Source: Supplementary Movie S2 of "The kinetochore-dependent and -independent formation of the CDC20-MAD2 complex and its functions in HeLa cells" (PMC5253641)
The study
The authors examine when and where the checkpoint proteins CDC20 and MAD2 interact during the human cell cycle, mostly in fixed HeLa cells, and test what the nuclear pore component Tpr contributes. They also follow cyclin B1, a mitotic regulator marked for destruction by the APC/C.

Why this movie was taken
It is the Tpr siRNA example, for comparison with control cells. The cells are living human RPE1 (retinal pigment epithelium) cells, not HeLa, with Venus knocked in at the cyclin B1 gene (CCNB1-Venus). They were treated with siRNA against Tpr for 72 h before filming. Left panel: cyclin B1-Venus (green; brightness reports the amount of cyclin B1), a maximum projection of a confocal z-stack. Right panel: the same field in DIC (grey), used to help judge cell cycle stage. One image every 5 min at 37 °C; the printed clock runs from -01:15 to 01:20, read as h:min. The event set as time zero is not stated. No scale is given for the movie.

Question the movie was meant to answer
In a cell treated with Tpr siRNA, how does the level and location of cyclin B1-Venus change over time, and how does this relate to the cell's progress through the cell cycle?

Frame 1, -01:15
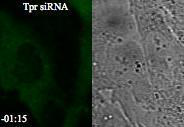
Cyclin B1 is the activating partner of CDK1, and its rise and destruction drive a human cell into and out of mitosis. From other work, it builds up through G2, mostly in the cytoplasm because it is exported from the nucleus faster than it enters; it moves into the nucleus in prophase, just before the envelope breaks down. The APC/C, activated by CDC20, then marks it for proteolysis, but MAD2 at unattached kinetochores helps hold CDC20 inactive until the chromosomes are attached. Tpr, in the nuclear pore basket, anchors MAD1 and MAD2 and is thought to support this brake, so its depletion might let cyclin B1 be lost too early. Because Venus is knocked into the cyclin B1 gene, brightness follows the endogenous protein.

The RPE1 cell is still in interphase, probably G2: cyclin B1-Venus is present but dim in the cytoplasm and largely excluded from an oval, intact nucleus. A slightly brighter patch beside the nucleus could be cyclin B1 at the centrosome, or simply thicker cytoplasm. In DIC the cell is flat and spread, with no mitotic rounding. Some neighbours also carry Venus, while the darker strip between them probably holds a cell with little cyclin B1, perhaps in G1. This frame alone cannot show any effect of losing Tpr.

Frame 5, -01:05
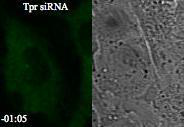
The cell remains in interphase, probably G2, with cyclin B1 still held in the cytoplasm. Cyclin B1-Venus stays dim, with no clear gain or loss, and the nucleus is still darker than its surroundings. The nuclear boundary is therefore intact, and the switch to rapid nuclear import in prophase has not begun. Continued exclusion also suggests that Tpr depletion, if effective here, has not abolished the balance of import and export that keeps cyclin B1 out.

A small Venus spot now lies at the nuclear edge facing away from the dark neighbour. It could be cyclin B1 at a centrosome, where it is known to concentrate in G2, but the signal is near background and the projection cannot give its depth. The earlier patch on the opposite side has faded, so that one is more likely uneven cytoplasm or noise.

In DIC the cell is still flat, with no rounding. Its boundary with the dark neighbour has shifted, probably through crawling plus some field drift.

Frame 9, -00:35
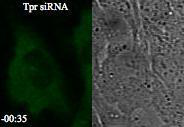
The cell remains in G2 and is crawling rather than rounding: its Venus-filled body shortens along its length and widens slightly, while the area it covers hardly changes since -01:05. In DIC new edges appear where it meets its neighbours, but the cell stays flat. Loosening of adhesions before mitotic rounding would be expected to shrink the spread area, so ordinary rearrangement of the motile sheet explains this better.

Cyclin B1-Venus in the cytoplasm has brightened by roughly a fifth, most clearly in the last 10 min. This fits continued synthesis in G2 while destruction by the APC/C is low, although a thickening cell fills each optical section better and would also look brighter. The nucleus is still darker than the cytoplasm, but it has brightened from about half to about 60% of the cytoplasmic level, so a little cyclin B1 may be entering; overlying cytoplasm in the projection could do the same. The abrupt nuclear import of prophase has not happened.

A faint spot persists, now over the nucleus, making a centrosome more likely than noise. Losing Tpr, if effective here, has not prevented cyclin B1 from being maintained before mitosis.

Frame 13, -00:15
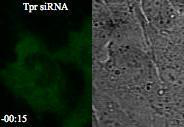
The cell is still in G2, attached and motile. By -00:20 it has pushed a broad, Venus-filled lobe out from the side facing away from the dark neighbour, and it keeps this at -00:15, which is spreading rather than mitotic rounding. The Venus-positive neighbour has also spread toward it past the end of the dark cell, so the whole sheet is rearranging. In DIC the cell stays flat, and a curved outline that is probably the nuclear edge shows from -00:20, consistent with an intact envelope.

Cyclin B1-Venus holds at about the same low level, so synthesis and destruction appear nearly balanced over these 20 min. The nucleus still holds only a little over half the cytoplasmic level and is darkest at one end. Slight cyclin B1 entry is possible, but cytoplasm lying over the nucleus in the projection could also do this. The spot over the nucleus persists and moves with the cell, which favours a centrosome. Neither prophase import nor premature cyclin B1 loss is visible.

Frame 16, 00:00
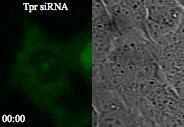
The neighbour at the edge of the field has probably entered prophase, moving cyclin B1 into its nucleus, while the central cell is still at the end of G2. In the neighbour, a darker area that may be the nucleus is visible at -00:10 and a faint spot at -00:05; by 00:00 a bright, smoothly curved patch of Venus fills the same region while the arm it had extended toward the central cell dims by about a quarter. Gain in one place with loss in the other within 5 min points to import driven by CDK1 activation, not synthesis. Because the field cuts this cell off, thinning of the arm and movement into view could contribute.

In the central cell, cyclin B1-Venus stays steady and mostly cytoplasmic, and the nucleus remains a dark oval. Its level does creep up, from about 55–60% of the cytoplasm to about three quarters by 00:00, so import may just be starting, although haze from the spot above it adds to this. That spot has sharpened and roughly doubled in contrast, supporting cyclin B1 build-up at a centrosome, where CDK1 is known to be activated first. DIC shows no rounding. Premature cyclin B1 loss is not visible before mitosis.

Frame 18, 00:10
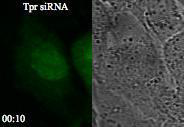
The central cell has entered prophase: cyclin B1 has moved from the cytoplasm into the nucleus within about 10 min. At 00:05 the dark nuclear oval has vanished, its Venus level now matching the cytoplasm; by 00:10 the nucleus is at least twice as bright as the cytoplasm, which has dimmed. The whole-cell Venus signal changes by only a few per cent, so this is redistribution, not new synthesis. In other cells, CDK1 and Plk1 activity speeds cyclin B1 import and weakens its export. The sharp nuclear rim suggests that the envelope still holds the protein in, and DIC shows no full rounding.

At 00:05 two faint spots lie well apart over the nuclear region where one dominated before, probably centrosomes separating to form the spindle poles; by 00:10 they are hard to pick out against the nuclear signal.

The neighbour has pulled back the arm it had spread toward this cell, leaving a dark gap, and gains a smooth curved border in DIC that matches the edge of its Venus. It is probably rounding for mitosis; Venus now fills its visible part, so its envelope may already have broken down. Tpr loss, if effective, has not blocked import, and no premature cyclin B1 loss is evident.

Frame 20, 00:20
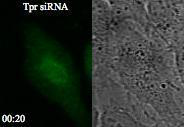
The nuclear envelope of the central cell has probably broken down between 00:10 and 00:15, taking the cell into prometaphase. The sharp nuclear rim of cyclin B1-Venus is gone by 00:15, and the cytoplasm, which had dimmed during import, brightens again through 00:20. This fits cyclin B1 spilling out of the nucleus. The whole-cell signal stays within about 5% of its prophase value, so the protein is being redistributed, not destroyed.

Some cyclin B1 stays concentrated in the cell centre, in a patch that is smaller and blurrier than the nucleus was but no dimmer, and that by 00:20 is drawn out along the cell's long axis. Retention at this level suggests binding and not just leftover nuclear protein; it is probably on the forming spindle, since cyclin B1 is known to bind spindle microtubules and poles, and on chromosomes. A small spot within the patch could be a pole. In DIC, granules are scattered across the centre and the cell has not fully rounded.

The neighbour's visible part has shrunk toward the field edge, through rounding or drift. With checkpoint signalling expected now, Tpr loss has caused no cyclin B1 collapse.

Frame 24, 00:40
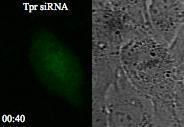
The cell has aligned its chromosomes, probably satisfied the checkpoint, and begun destroying cyclin B1. Up to 00:35, cyclin B1-Venus gathers into a compact, brighter central patch, as expected for a maturing spindle, while the whole-cell signal holds steady. Between 00:35 and 00:40 the centre dims by about 40%, the surrounding cytoplasm by about 20–25%, and the whole cell by about 30%. Because both pools fall, release from the spindle into the cytoplasm cannot explain it alone; net destruction is more likely, though a rounding cell partly leaving the imaged stack could add to the drop. In other RPE1 cells, cyclin B1 disappears first from chromosomes, spindle and centrosomes, through APC/C- and proteasome-dependent destruction (PMC11445581). The centre here is still about twice as bright as the cytoplasm.

The cell also rounds late: its long tail shortens and it becomes oval, while in DIC granules gather around a clearer centre, probably excluded by the spindle. A dark band lies across the cell's long axis at 00:40, within the Venus patch, and is probably the metaphase plate; a vaguer dark area is there at 00:35.

Loss begins 20–30 min after probable envelope breakdown, so the brake was not absent. The neighbour has left the field.

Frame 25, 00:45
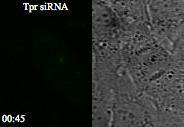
The cell has entered anaphase and destroyed nearly all its cyclin B1, so APC/C-CDC20 is fully active. In DIC, two parallel dark bars, the separated sister chromatid sets, now flank the place where the probable metaphase plate lay at 00:40, spaced along the cell's long axis. In other cells, APC/C also destroys securin, freeing separase to cut the cohesin that joins the sisters.

Cyclin B1-Venus falls across the whole cell within 5 min, to no more than about a tenth of its 00:35 level. Because the cell stays in place and separates its chromosomes, destruction explains this better than redistribution or leaving the imaged stack. The faint remaining spot lies between the chromatid sets, over a dark granule, so it is more likely granule autofluorescence or residual protein than a spindle pole.

Anaphase follows probable envelope breakdown by about 25–35 min, with sisters separating into two orderly sets. That interval gives no sign of a hurried exit, although one cell cannot show whether Tpr depletion changed it.

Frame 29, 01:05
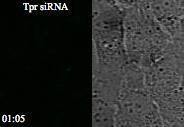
The cell has left mitosis and is probably finishing cytokinesis, with cyclin B1 held at background. In DIC, the separated chromatid bars are no longer recognisable from 00:50. At that time a dark streak with bright edges appears at the former midzone, and a short ridge stays near there to 01:05; this may be the midbody bridge. Flatter areas with long new edges spread on either side, as expected for daughters readhering. Furrow closure and reforming nuclei are not resolved. In other cells, loss of CDK1 activity lets phosphatases reverse mitotic phosphorylation, allowing furrowing, chromatin decondensation and respreading.

Cyclin B1-Venus does not recover over 20 min. This fits APC/C staying active, from other work by switching from CDC20 to CDH1, and little new synthesis in early G1. The last faint spot coincides with the same dark granule in every frame, which favours autofluorescence over residual cyclin B1.

Despite Tpr siRNA, mitotic exit appears to proceed; any subtler chromosome segregation error would be missed here.

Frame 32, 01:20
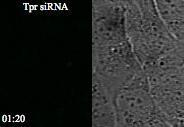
The daughters are probably in early G1, with cyclin B1 still at background about 35 min after anaphase became visible. Any new synthesis must be too slow to outpace destruction, as expected while APC/C-CDH1 is active. In DIC the sheet around the former midzone stays flat and granular, and long cell borders change from frame to frame, consistent with daughters and neighbours respreading and crawling.

The ridge between the daughters lengthens at 01:10, persists at 01:15 and is barely visible by 01:20. If it was the midbody bridge, it may have thinned or left focus; abscission usually comes later in other human cells, and it could instead have been an ordinary cell edge. The last Venus-channel spot moves with the dark granule and nearly fades at 01:20, again favouring autofluorescence.

This cell imported, maintained and destroyed cyclin B1 in the normal order despite Tpr siRNA. In the study's control movie, the cell goes from the last frame of nuclear exclusion to divided daughters in 30 min, against 45 min to visible anaphase here, so this cell does not show the early cyclin B1 loss that a weakened checkpoint predicts. One cell of each kind cannot establish a delay, and knockdown is not shown here.

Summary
Cyclin B1 activates CDK1 to drive mitotic entry; its APC/C-dependent destruction allows exit. From other work, MAD2 restrains APC/C-CDC20 until chromosomes attach, Tpr anchors MAD1 and MAD2 at nuclear pores, and Tpr depletion has been reported to hasten mitotic exit (PMC4695854).

From -01:15 to 00:00 the central RPE1 cell was probably in G2, crawling in the sheet, with cyclin B1-Venus dim, mostly cytoplasmic and largely excluded from the nucleus. A spot near the nucleus, probably a centrosome, sharpened by 00:00, when nuclear level had begun to creep up. Cyclin B1 then moved into the nucleus: exclusion was lost at 00:05 and nuclear enrichment was clear at 00:10, with whole-cell signal unchanged. The sharp nuclear rim was gone by 00:15, indicating probable envelope breakdown. Cyclin B1 then gathered in the cell centre, probably on the spindle and chromosomes, until 00:35, its total nearly constant. At 00:40, with a probable metaphase plate in DIC, the whole cell had lost about 30%, the centre more than the cytoplasm; by 00:45 no more than a tenth remained and DIC showed two separated chromatid sets. Cyclin B1 remained at background to 01:20 while the daughters apparently respread, as expected if APC/C stayed active and synthesis was low in early G1.

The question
In this cell, cyclin B1 stayed low and mostly cytoplasmic in probable G2 (-01:15 to 00:00), entered the nucleus in prophase (00:05 to 00:10), dispersed at probable envelope breakdown (by 00:15), concentrated centrally until 00:35, then disappeared between 00:35 and 00:45 as the cell passed from metaphase to anaphase. Probable breakdown to visible anaphase took about 25–35 min. In the control movie, where 00:00 is likewise the last frame of clear nuclear exclusion, most cyclin B1 went between 00:20 and 00:25 and two daughters were present at 00:30. The Tpr siRNA cell was therefore about 15 min slower, not faster, to lose cyclin B1. As displayed, its whole-cell Venus in early mitosis was about two thirds of the control's, but display scaling may differ between the movies. The movie answers the descriptive question clearly for localisation and loss, only partly for level. Whether losing Tpr changed amount or timing needs more cells and proof of knockdown.

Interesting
1. Cyclin B1 falls by about 40% in the centre at 00:40 but by only about 20–25% in the cytoplasm. Other RPE1 cells lose it first from chromosomes and spindle by local destruction, and proteasome inhibition stops this (PMC11445581), so the Tpr siRNA cell seems to keep the normal order. Moderate confidence in the pattern, low to moderate in the cause, with one frame during the fall. Test: image every 30 s with labelled chromosomes, with and without Tpr.

2. A spot over the nucleus sharpens by 00:00, and two lie apart at 00:05, before nuclear enrichment. Cyclin B1 may accumulate on centrosomes that then separate, perhaps marking early CDK1 activation. The control also shows a bright spot over the nucleus just before enrichment, so this probably does not depend on Tpr loss. Moderate to low confidence, given the weak signal. Test: co-image a centrosome marker and a CDK1 activity sensor.

3. This cell kept its cyclin B1 longer than the control cell, the opposite of what a weakened checkpoint predicts. Slower chromosome alignment could prolong checkpoint signalling at kinetochores, knockdown could be partial, or the two cells may simply differ. Low confidence. Test: time envelope breakdown, plate formation and anaphase in many cells, with and without a low dose of an MPS1 inhibitor and with Tpr levels measured.

